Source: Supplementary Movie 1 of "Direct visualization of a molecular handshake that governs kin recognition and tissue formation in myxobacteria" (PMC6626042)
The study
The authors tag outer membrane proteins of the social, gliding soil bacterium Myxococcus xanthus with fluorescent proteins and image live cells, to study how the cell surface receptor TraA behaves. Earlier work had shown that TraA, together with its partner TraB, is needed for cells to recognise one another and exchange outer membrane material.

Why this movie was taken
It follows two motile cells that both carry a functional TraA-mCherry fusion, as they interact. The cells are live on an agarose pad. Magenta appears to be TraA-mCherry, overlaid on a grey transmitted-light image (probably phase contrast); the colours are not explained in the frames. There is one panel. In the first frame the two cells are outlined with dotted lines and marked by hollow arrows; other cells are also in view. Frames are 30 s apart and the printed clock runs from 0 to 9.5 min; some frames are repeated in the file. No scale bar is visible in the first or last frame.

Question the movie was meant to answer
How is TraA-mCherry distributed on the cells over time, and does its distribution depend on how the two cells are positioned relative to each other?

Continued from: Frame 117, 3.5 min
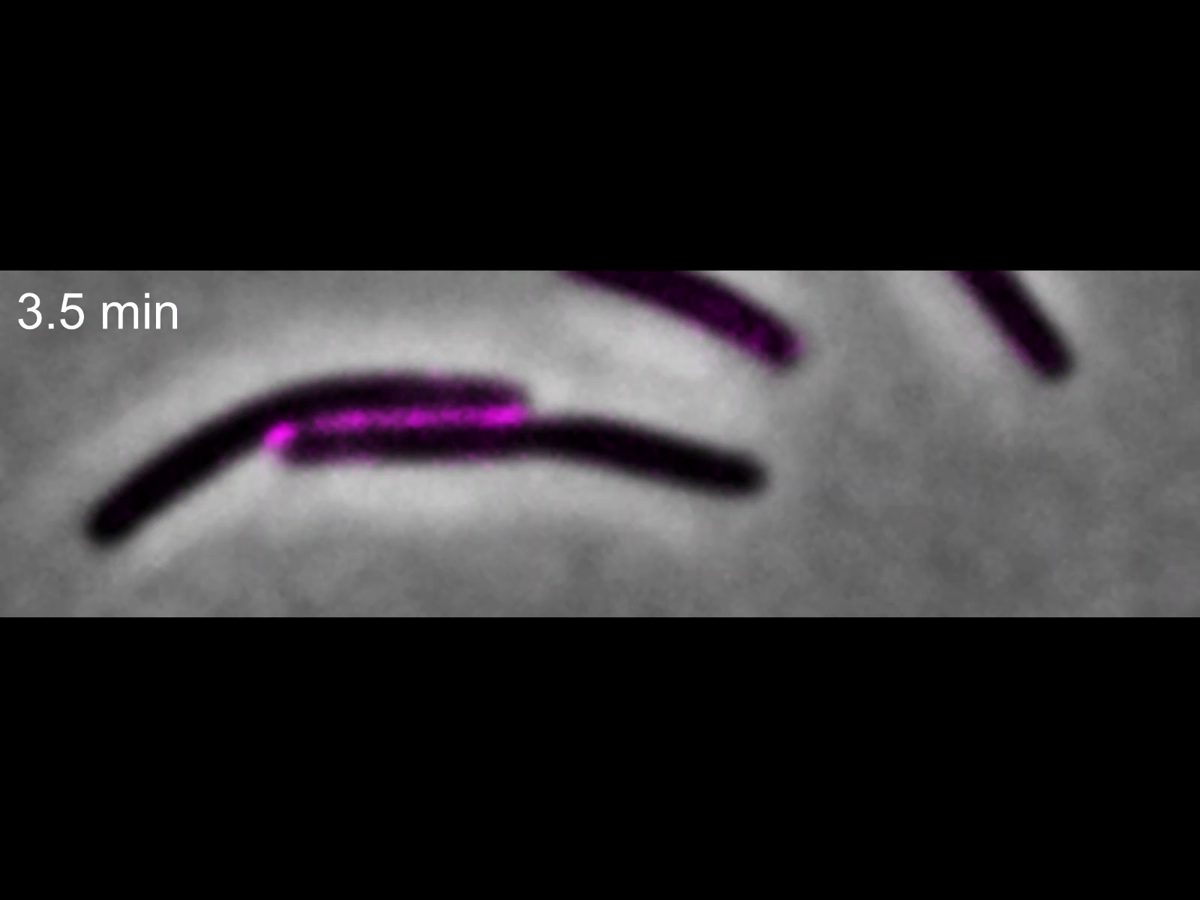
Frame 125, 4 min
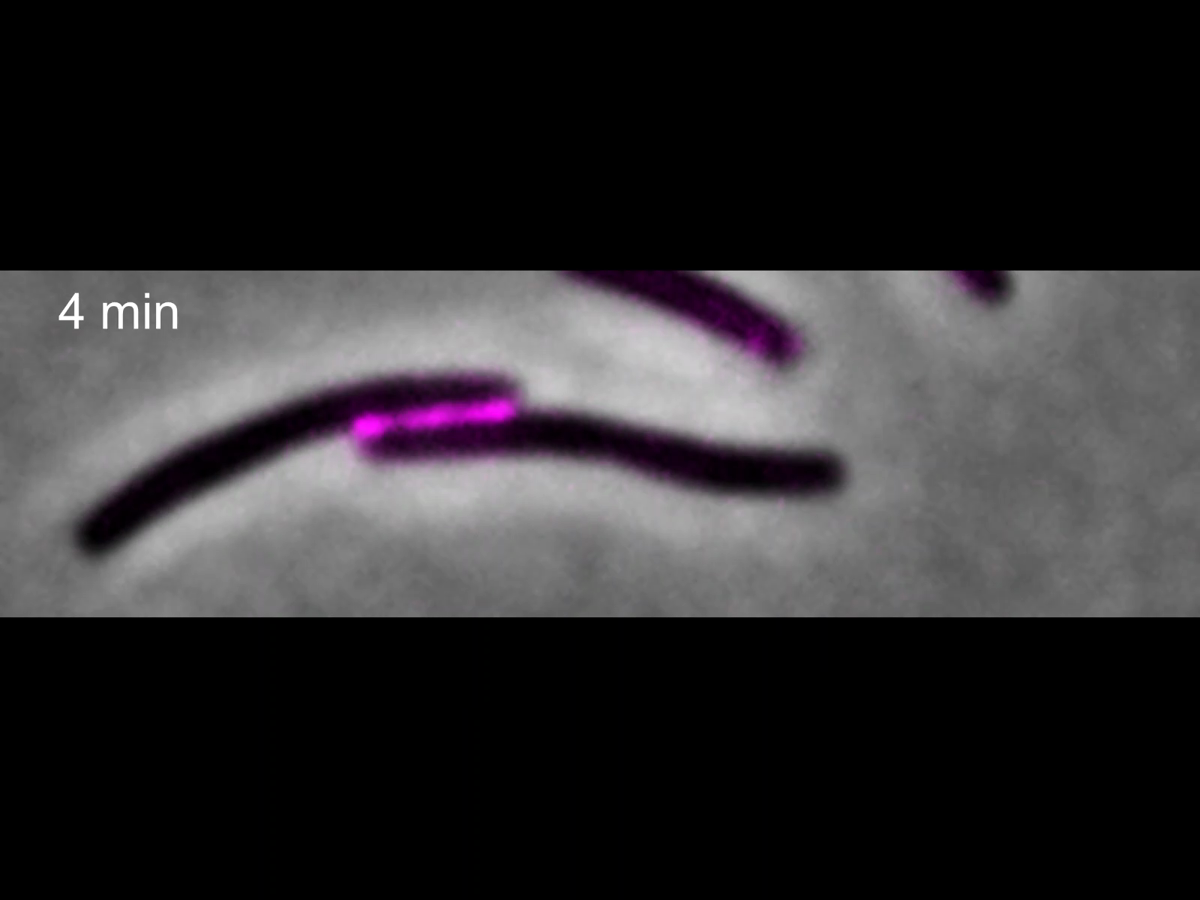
The cells keep pulling apart, and their shared TraA-mCherry is packed into a still shorter junction. The partner does nearly all the moving, gliding almost a fifth of a body length while the pursuer barely advances. Contact falls from about half to about a third of a body length, yet the patchy band becomes brighter and almost continuous, brightest near both ends, where each cell's trailing pole lies on the other's flank.

The pursuer's near-stall is informative: the junction's edge sweeps back along its almost stationary flank, and the membrane it uncovers is dark. Its receptors have therefore probably been dragged through its outer membrane by TraA bound on the moving partner; its own gliding is not needed. The cluster at the partner's pole could partly be that cell's receptors carried along, but this alone would not explain the brightening of the whole band.

Adhesion might be holding the pursuer back, though a spontaneous pause or an impending reversal is equally possible.

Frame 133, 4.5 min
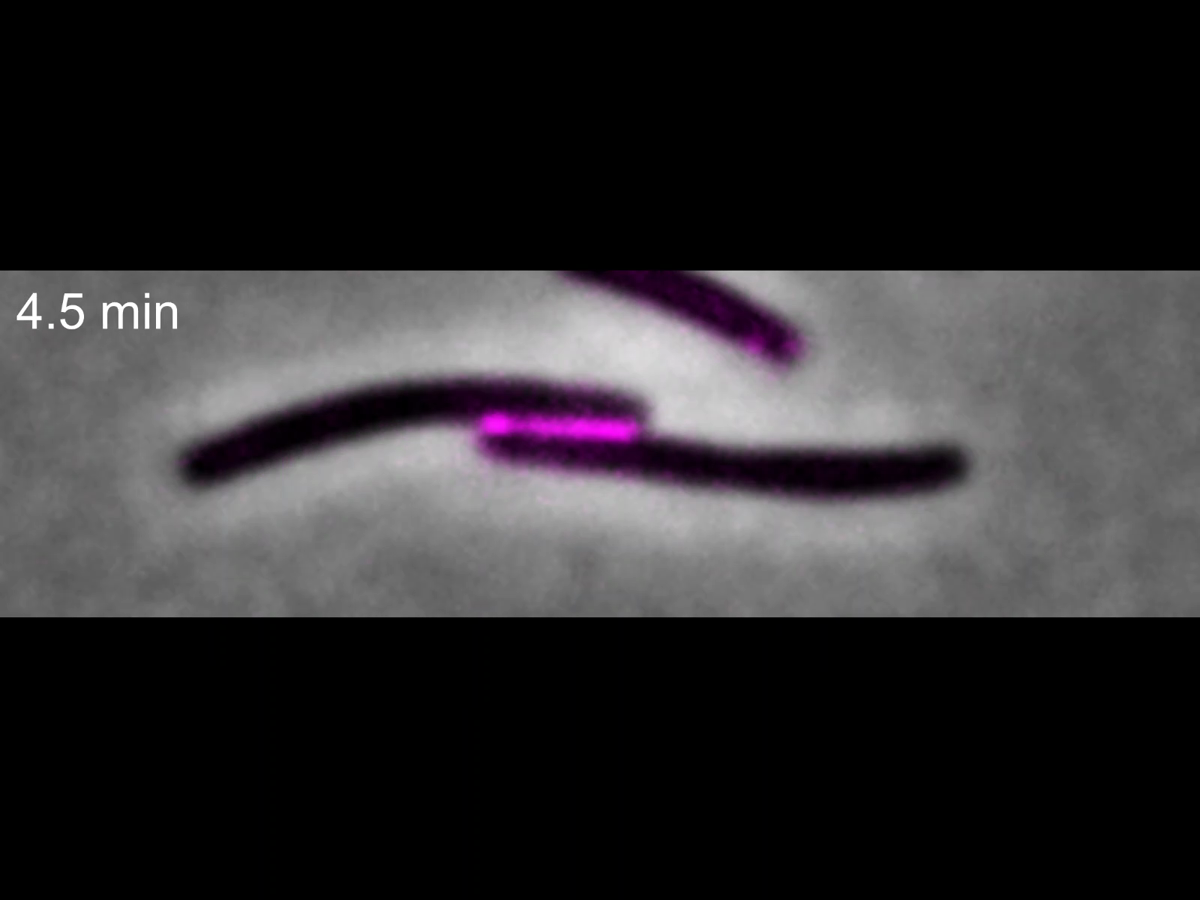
The two cells have stopped sliding apart and now travel together. The partner keeps gliding about a quarter of a body length in its own direction, and the pursuer moves backward by almost the same distance, with its former trailing pole in front. The overlap stays near a third of a body length, and the neighbour above has not moved, so this is real gliding rather than field drift.

The pursuer has either reversed or is being towed through TraA-mediated adhesion. Matched speeds favour mechanical coupling, but the partner has not slowed under any added load, so a reversal remains possible.

TraA-mCherry travels with the junction as a bright, nearly continuous band, still brightest near its two ends. Both exposed body segments stay dark although sliding has stopped. Binding across the junction is therefore probably enough to retain the receptors, with no continuing drag needed and no visible refilling from new synthesis within 30 s.

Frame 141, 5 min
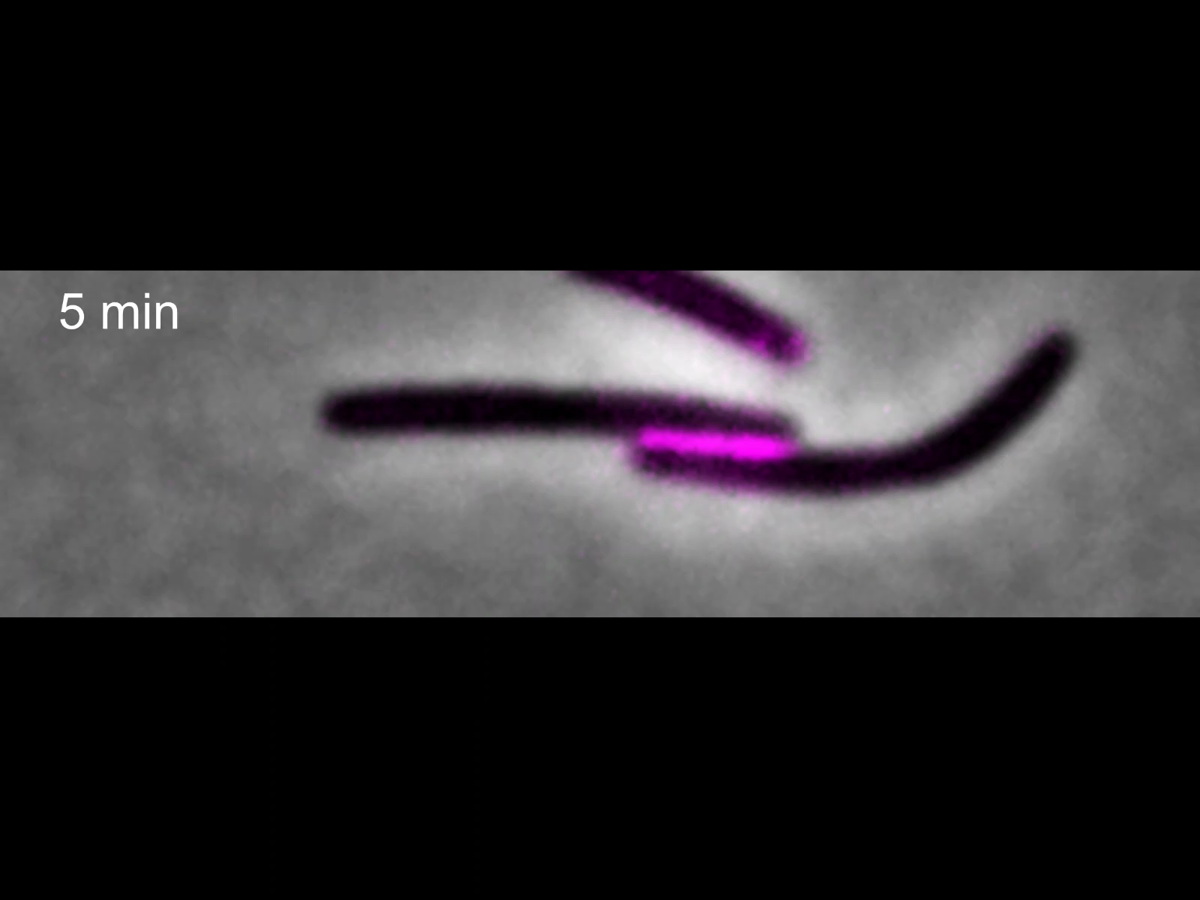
The two cells are moving as a coupled pair, with almost no sliding between them. Both travel nearly a third of a body length in the partner's direction, and their overlap stays near a third of a body length. The partner's front bends sharply away from its earlier line, yet the pursuer keeps pace and straightens from an arc. Towing through TraA-mediated adhesion would pull a flexible rod straight, but a reversed pursuer gliding under its own power could do the same. A second interval of matched motion favours coupling without ruling out reversal.

TraA-mCherry stays confined to the travelling junction. The bright ends have blended into a more even band, now strongest toward the pursuer's front pole, so captured receptors can probably still rearrange within the contact. The distal exposed segments remain dark after about a minute of little sliding, showing that retention outlasts the sweep that gathered the receptors. The pursuer's front passes the neighbour across a visible gap, and no new cluster forms there.

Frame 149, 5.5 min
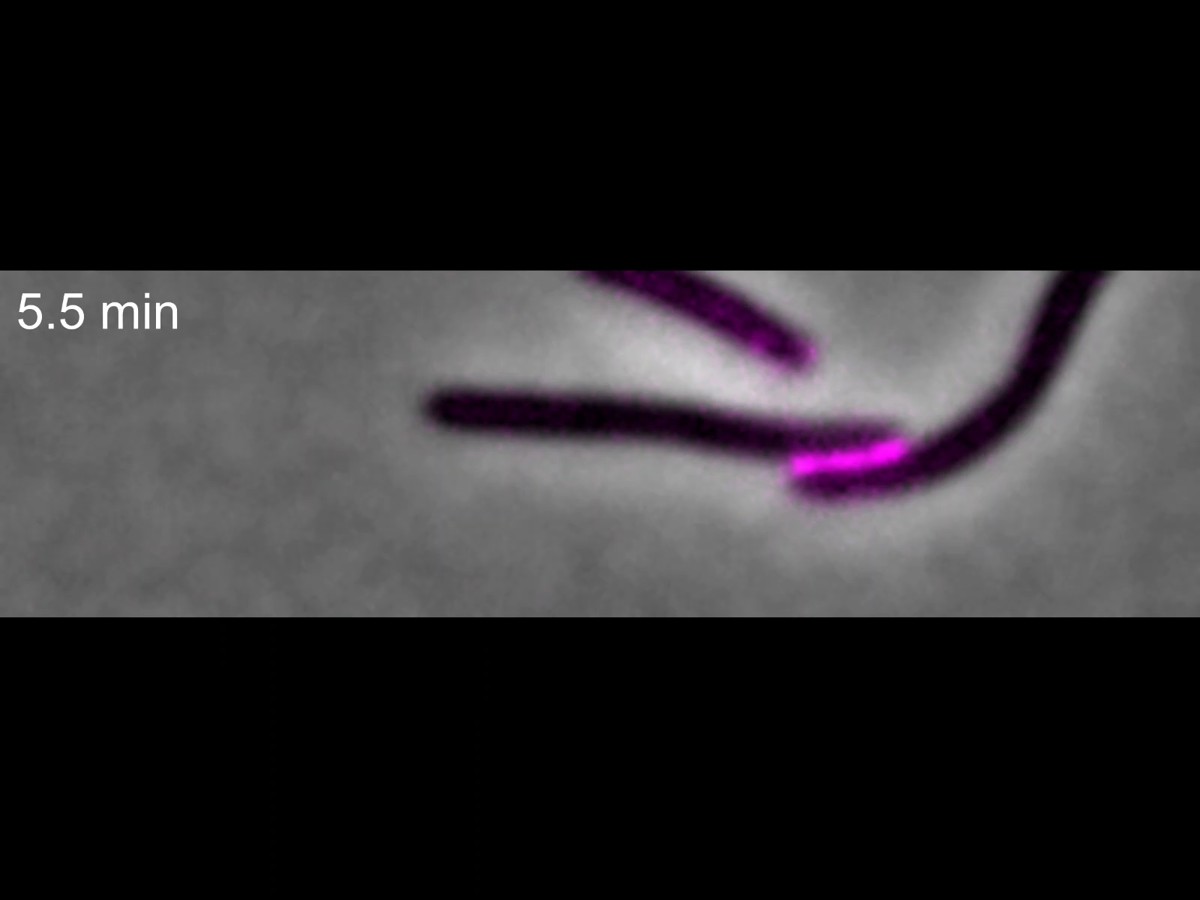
The pair is still travelling together, but the coupling has begun to slip. The partner's trailing pole advances about a third of a body length while the pursuer covers just over a fifth in the same direction, so their overlap shrinks from about a third to a quarter of a body length. The pursuer's front now bends along the partner's curving flank, as expected if adhesion keeps their surfaces together. Slippage fits towing through TraA bonds held in fluid membranes, but also a reversed pursuer gliding more slowly under its own power.

TraA-mCherry is still strongly concentrated in the shortened junction, but retention is no longer as tight. Both exposed bodies are about half again as bright as at 5 min, while the neighbour barely changes, and the membrane just uncovered on each cell is about as bright as it was before contact instead of dark. Some receptors have therefore probably slipped out of the closing contact edges into the bodies. The band is shorter and near saturation in the display, so its own loss or packing cannot be judged from brightness.

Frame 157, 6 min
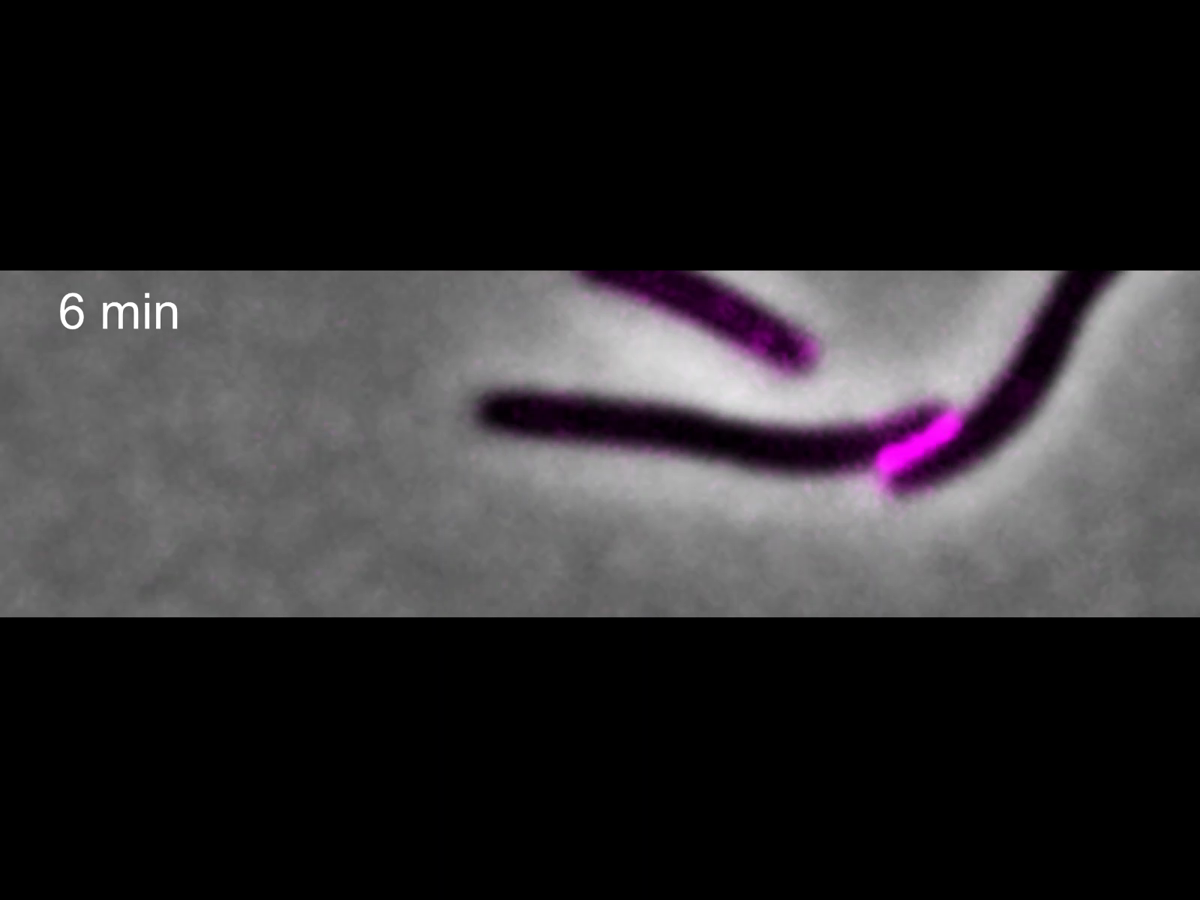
The partner is still drawing away, and the TraA-rich junction shortens again. Both cells have slowed: the partner advances about a fifth of a body length, the pursuer only about a tenth, reducing their overlap from about a quarter to just under a fifth. That they slow together fits mechanical coupling, with the partner towing through a contact that slips, although a reversed pursuer slowing independently remains possible. The pursuer's front has also curved further to follow the partner's flank, as adhesion between flexible bodies would produce.

TraA-mCherry now fills the shorter junction as a thicker, more continuous band, swollen at the partner's trailing pole. The neighbour's dim signal is little changed, so a general brightening is unlikely. Bound receptors are therefore probably being packed more densely as the contact edges close in, though saturation and blur could exaggerate the thickening and prevent a count of the receptors retained. The membrane next to the junction keeps a weak signal, near its level before contact, while the far ends stay darker, so capture at the edges is probably incomplete.

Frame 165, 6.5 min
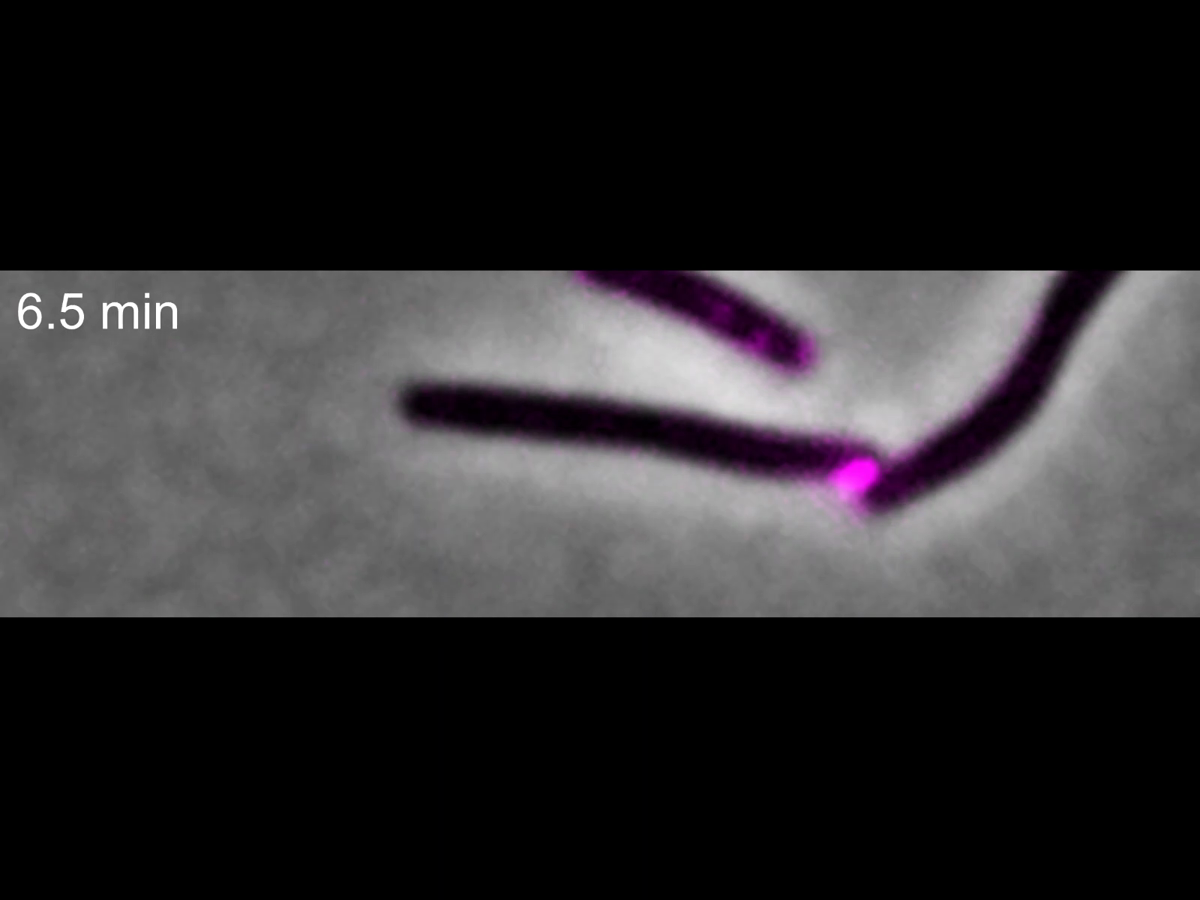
The pursuer has changed direction and is gliding away from its partner, shrinking their TraA-rich junction to a small contact near their poles. It retreats about a sixth of a body length, and its curved end straightens as it withdraws. The partner, which had been pulling the other way, has stalled, and its trailing pole shifts slightly after the pursuer. TraA-mediated adhesion may be dragging it, or it may be starting to reverse. The pursuer may have reversed again, or it may have been towed earlier and now resumed its original direction once its partner stopped pulling.

TraA-mCherry has condensed from a band into one compact, intense cluster as the overlap falls from just under a fifth to about a tenth of a body length or less. Captured receptors therefore still follow the closing contact edges whichever cell does the moving, but probably not all of them: the membrane beside the cluster on both cells is at or slightly above its brightness before contact, and the compact cluster seems to hold less than the band did, although both are saturated. The cells have not separated.

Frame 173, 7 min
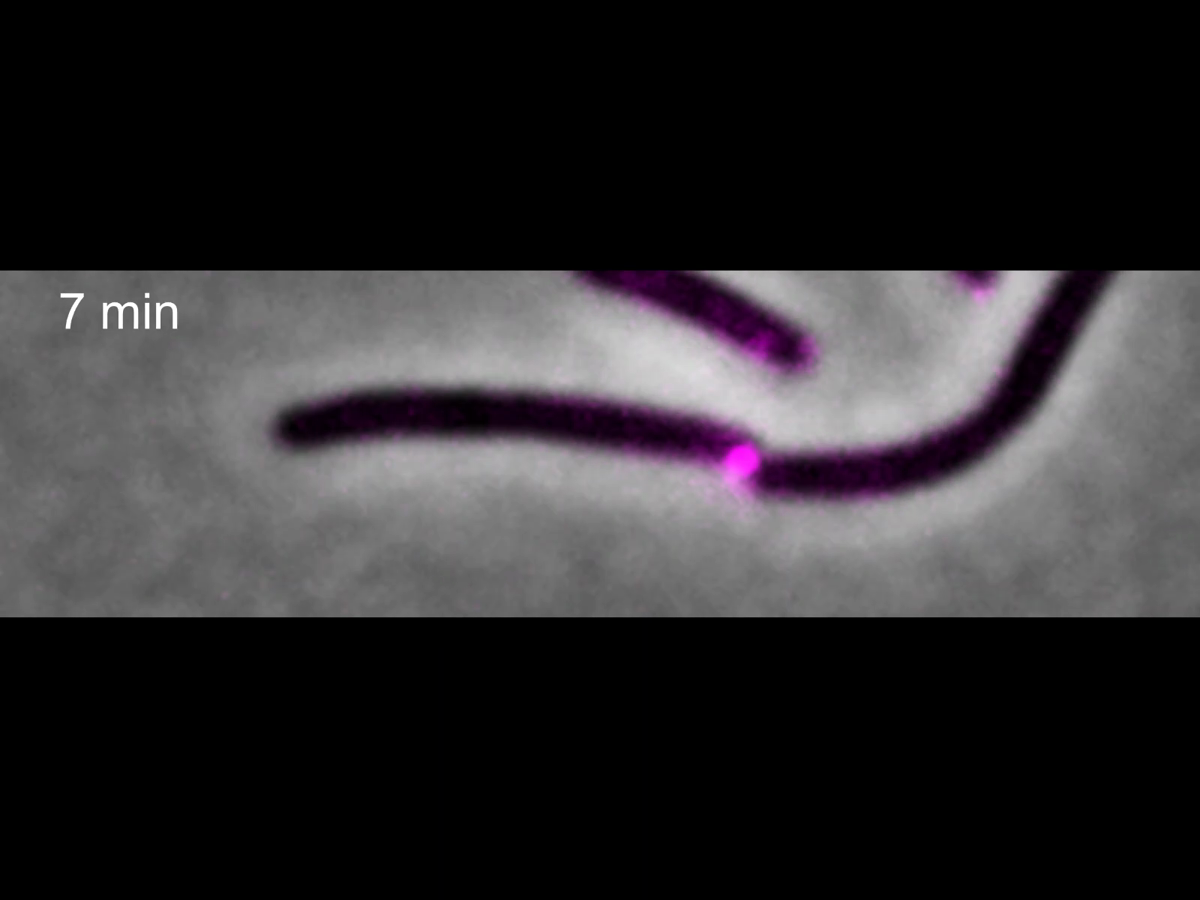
The pair has re-coupled with roles swapped: the pursuer now leads, and the partner follows with its formerly trailing pole in front. Both move about a quarter of a body length, while the upper neighbour stays put, so the partner's small shift at 6.5 min has become full-speed travel. TraA-mediated adhesion may be towing it, or it may have reversed. A second episode of matched motion, in the opposite direction, favours mechanical coupling. However, the partner bends around a curve rather than pulling straight, so it probably supplies some of its own propulsion.

TraA-mCherry moves with the shared contact as a smaller, rounder cluster, while the overlap narrows slightly, to under a tenth of a body length. The cell bodies are no longer evenly dark: on each, the part nearest the cluster is about twice as bright as the far end. Receptors are therefore probably escaping as the contact shrinks and spreading from the junction back along the bodies. Even this small junction has survived a fast displacement, so TraA bonds probably help hold it, though similar gliding speeds could also keep the cells together.

